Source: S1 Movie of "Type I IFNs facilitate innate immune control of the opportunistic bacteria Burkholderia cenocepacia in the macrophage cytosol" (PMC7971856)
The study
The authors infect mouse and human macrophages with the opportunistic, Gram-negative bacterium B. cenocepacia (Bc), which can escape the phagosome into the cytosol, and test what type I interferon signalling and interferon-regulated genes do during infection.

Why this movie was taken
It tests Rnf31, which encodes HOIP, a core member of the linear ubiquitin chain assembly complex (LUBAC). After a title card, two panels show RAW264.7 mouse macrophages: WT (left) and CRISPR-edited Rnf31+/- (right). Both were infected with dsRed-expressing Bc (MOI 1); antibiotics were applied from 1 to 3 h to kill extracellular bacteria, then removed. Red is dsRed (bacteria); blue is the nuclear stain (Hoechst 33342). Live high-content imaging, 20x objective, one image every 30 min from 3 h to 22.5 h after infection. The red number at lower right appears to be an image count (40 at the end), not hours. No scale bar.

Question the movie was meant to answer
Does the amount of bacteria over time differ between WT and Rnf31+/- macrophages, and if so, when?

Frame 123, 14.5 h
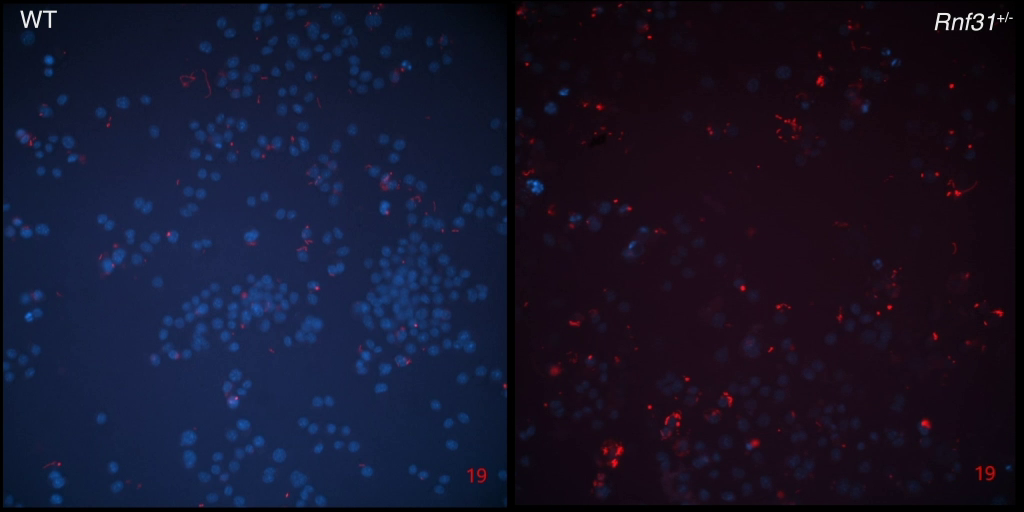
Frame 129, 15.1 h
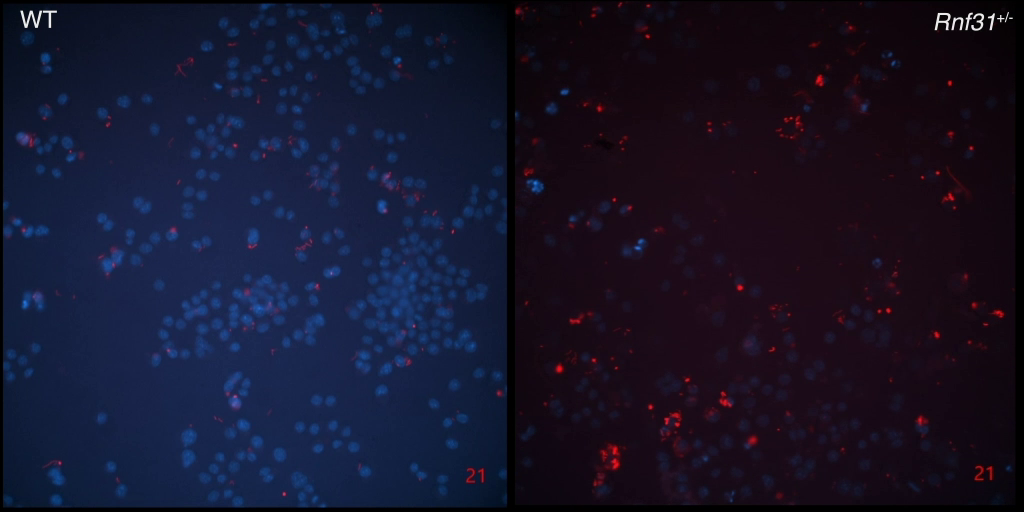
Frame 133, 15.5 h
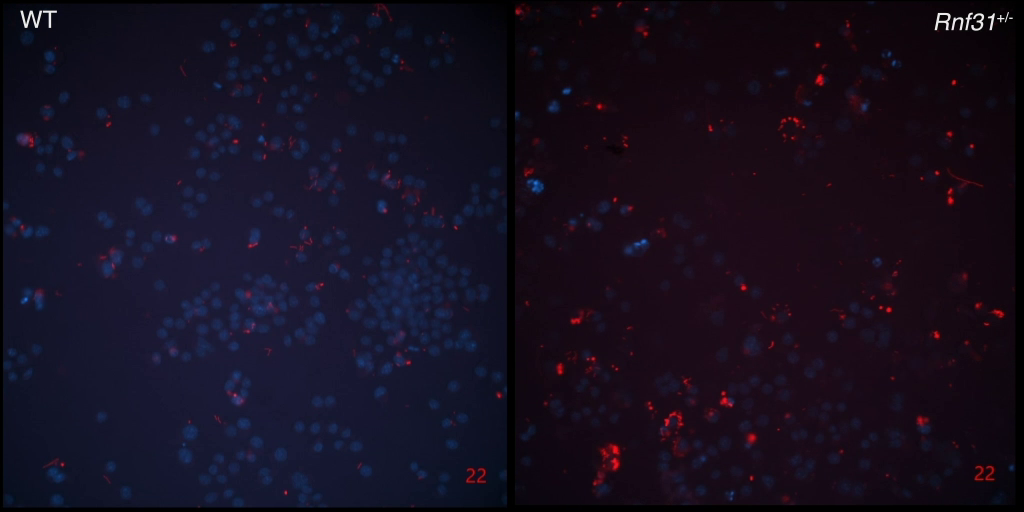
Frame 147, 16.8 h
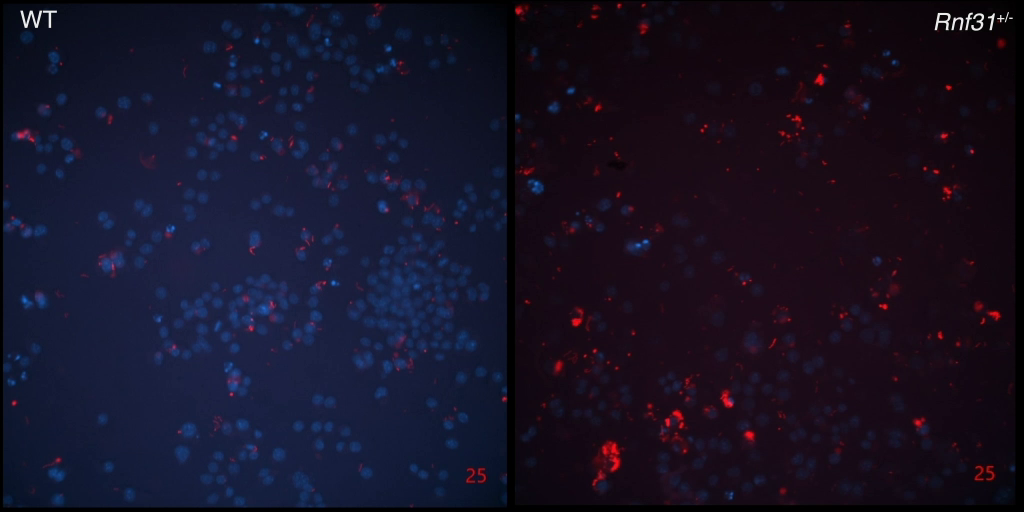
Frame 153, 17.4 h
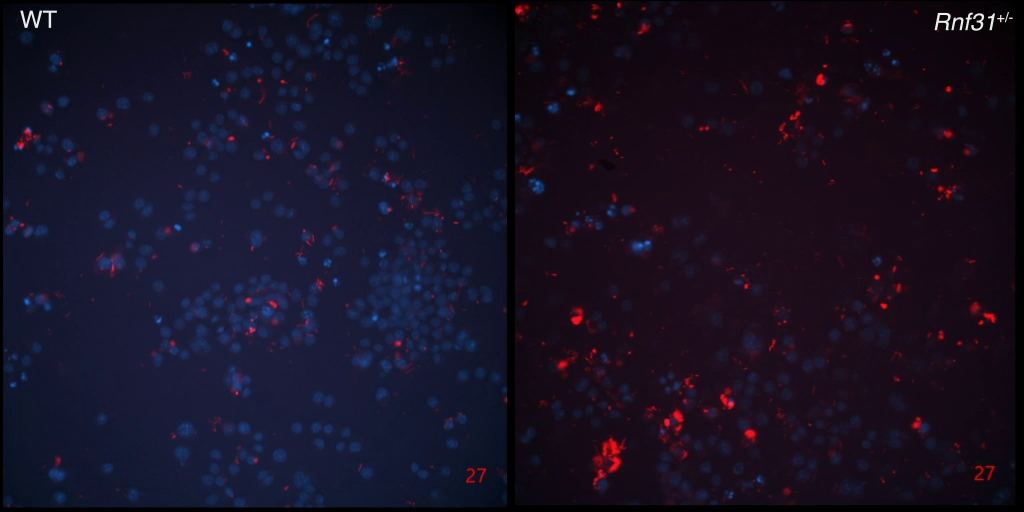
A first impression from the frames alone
Two long-collapsed giant cells stay nearly free of bacteria for hours, then fill in the same late window. Both nuclei were enlarged at the start and condensed at about 7 and 10 h. Their surroundings gain little dsRed until about image 33. Then bacteria spread around both and fill broad, rounded bodies by images 36-40, faster than the field as a whole. The cells are well apart, so a shared onset suggests an external trigger, such as enough free bacteria to invade remains, rather than each host's own intracellular clock. Large dead macrophages may act as a late growth niche. Infected neighbours engulfing the remains would look similar.

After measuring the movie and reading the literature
Bacteria suddenly fill two long-dead giant macrophages
In one field, two giant macrophages whose nuclei collapsed hours apart stayed almost clear of bacteria for roughly 5 to 12 hours, then both began to fill within about the same half hour; what set off the filling is untested.

The decisive tests of cause (a membrane dye, antibiotic kept in the medium) are absent, and the one cause test I could run came out mostly against a density trigger. The observation itself holds, in 2 of 2 named cells from one field.

Giant nucleus A condenses at 6-7 h; giant B breaks up from 8.5 h and is fully condensed by about 13 h. Red covers no more than about 3% of a disc over each until 18 h. By 19 h A is at 38% and B at 17.6%; at the end 97 and 85%, while the field rises smoothly from 4.4 to 11.8%. Of 2,137 quiet discs, 17 jumped by 19 h, 16 of them at A, B or a small condensed nucleus between them. "Nearly free" needs a caveat: both cells carried a small cluster at the margin for hours.

My preferred reading, at about 55%, is arrival from outside followed by growth. At A, separate rods ring the condensed nucleus before the body fills. Signal more than doubles in 30 minutes at each cell, when the field takes about three hours. Antibiotics had been gone since 3 h. The main rival is late breakout of bacteria already there: B first shows a blurred red body beside the nucleus. Membrane failure could accompany either.

The shared external trigger is weak. In the same panel, 4 of 10 quiet condensed nuclei started in that hour, five later, one never; elsewhere 0 of 50 did. Free bacteria rise without a step. Across all 60, filled nuclei had denser surroundings, but that reflects differences between panels; within panels the correlation is not significant. Six of nine WT nuclei stayed unfilled, several at densities similar to A and B, while some S2 WT nuclei filled at about 7 per 10^4 px. Onset did not follow collapse time either, a weak argument against a death clock.

In S2, 6 of 13 WT and 2 of 28 Ifnar1-/- condensed nuclei passed 15%, and two long-collapsed Ifnar1-/- giants stayed at 0-2%. So filling of dead cells recurs, but is not the rule, and A and B are extreme cases.

The paper plots total red or colonies and does not describe colonised remains. Pseudomonas gathering on dead epithelial cells is the nearest known result, with tuberculosis bacteria growing in dead macrophages next. What remains new is small: a long quiet phase and abrupt filling of two dead giants by B. cenocepacia, and a caution that some late red may come from dead cells.

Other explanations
1. Resident bacteria in or at the edge of each dead cell break out and multiply late (25%). For: early deposit at B, cluster at A, blurred bleb at B. Against: shared onset; B's deposit did not grow as the body filled (49% at 14.5 h, 20% at 22.5 h); the rate.
2. Late membrane failure (secondary necrosis) opens the remains. Compatible with either reading, and could explain why some dead cells fill and others at like density do not. Untested: no dye.
3. Infected neighbours engulf the remains (8%). Against: nuclei do not move and no nucleus comes alongside; red is a ring of rods. No membrane marker, so not excluded.
4. Focus, exposure or display change at image 32 (4%). Background and nuclear brightness shift slightly, but focus measure and free counts are smooth and other quiet discs stay quiet.
5. Coincidence or a local cause (the shared timing only): 4 of 10 condensed nuclei started in the same hour in one panel, 0 of 50 elsewhere; A, B and the nucleus between them are neighbours. This cannot be separated from a trigger with one field.

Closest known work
Nearest: PMC5158079 (passages read). P. aeruginosa recruits free-swimming bacteria onto apoptotic and necrotic epithelial cells within minutes. Same: free bacteria gathering on dead cells (if our reading is right). Differs: species, host cell, no hours-long quiet phase, bacteria then engulfed and killed.
PMC5319838 (passages read). M. tuberculosis grows faster in dead macrophages than in live ones or medium. Same: dead macrophage as niche. Differs: bacteria inside before death; doubling about 21-25 h.
PMC5501683 (passages read). Bcc in zebrafish need macrophages; later extracellular replication. No filling of dead macrophages in those passages.
PMC6411153 (abstract only): extracellular DNA aids B. pseudomallei adhesion.
Left as new: the hours-long quiet phase then abrupt filling of two dead giants by B. cenocepacia. Other search listings showed no such report; the search covers only open titles and abstracts.

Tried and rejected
Sharp field-wide trigger: not supported (4 of 10 started in the same hour; free bacteria have no step). Shared density threshold: pooled association only, absent within panels. Giant-only effect: rejected, a small nucleus between A and B went 2 to 37% in the same hour and a main-WT cell without clear collapse went 9 to 78%. All large dead cells fill: rejected, both largest isolated Ifnar1-/- giants stayed at 0-2%. Genotype effect: 9 of 10 in Rnf31+/- v 3 of 9 in WT, but one field each, and the brighter WT blue display makes its condensed nuclei less certain. Artefact: rival 4.

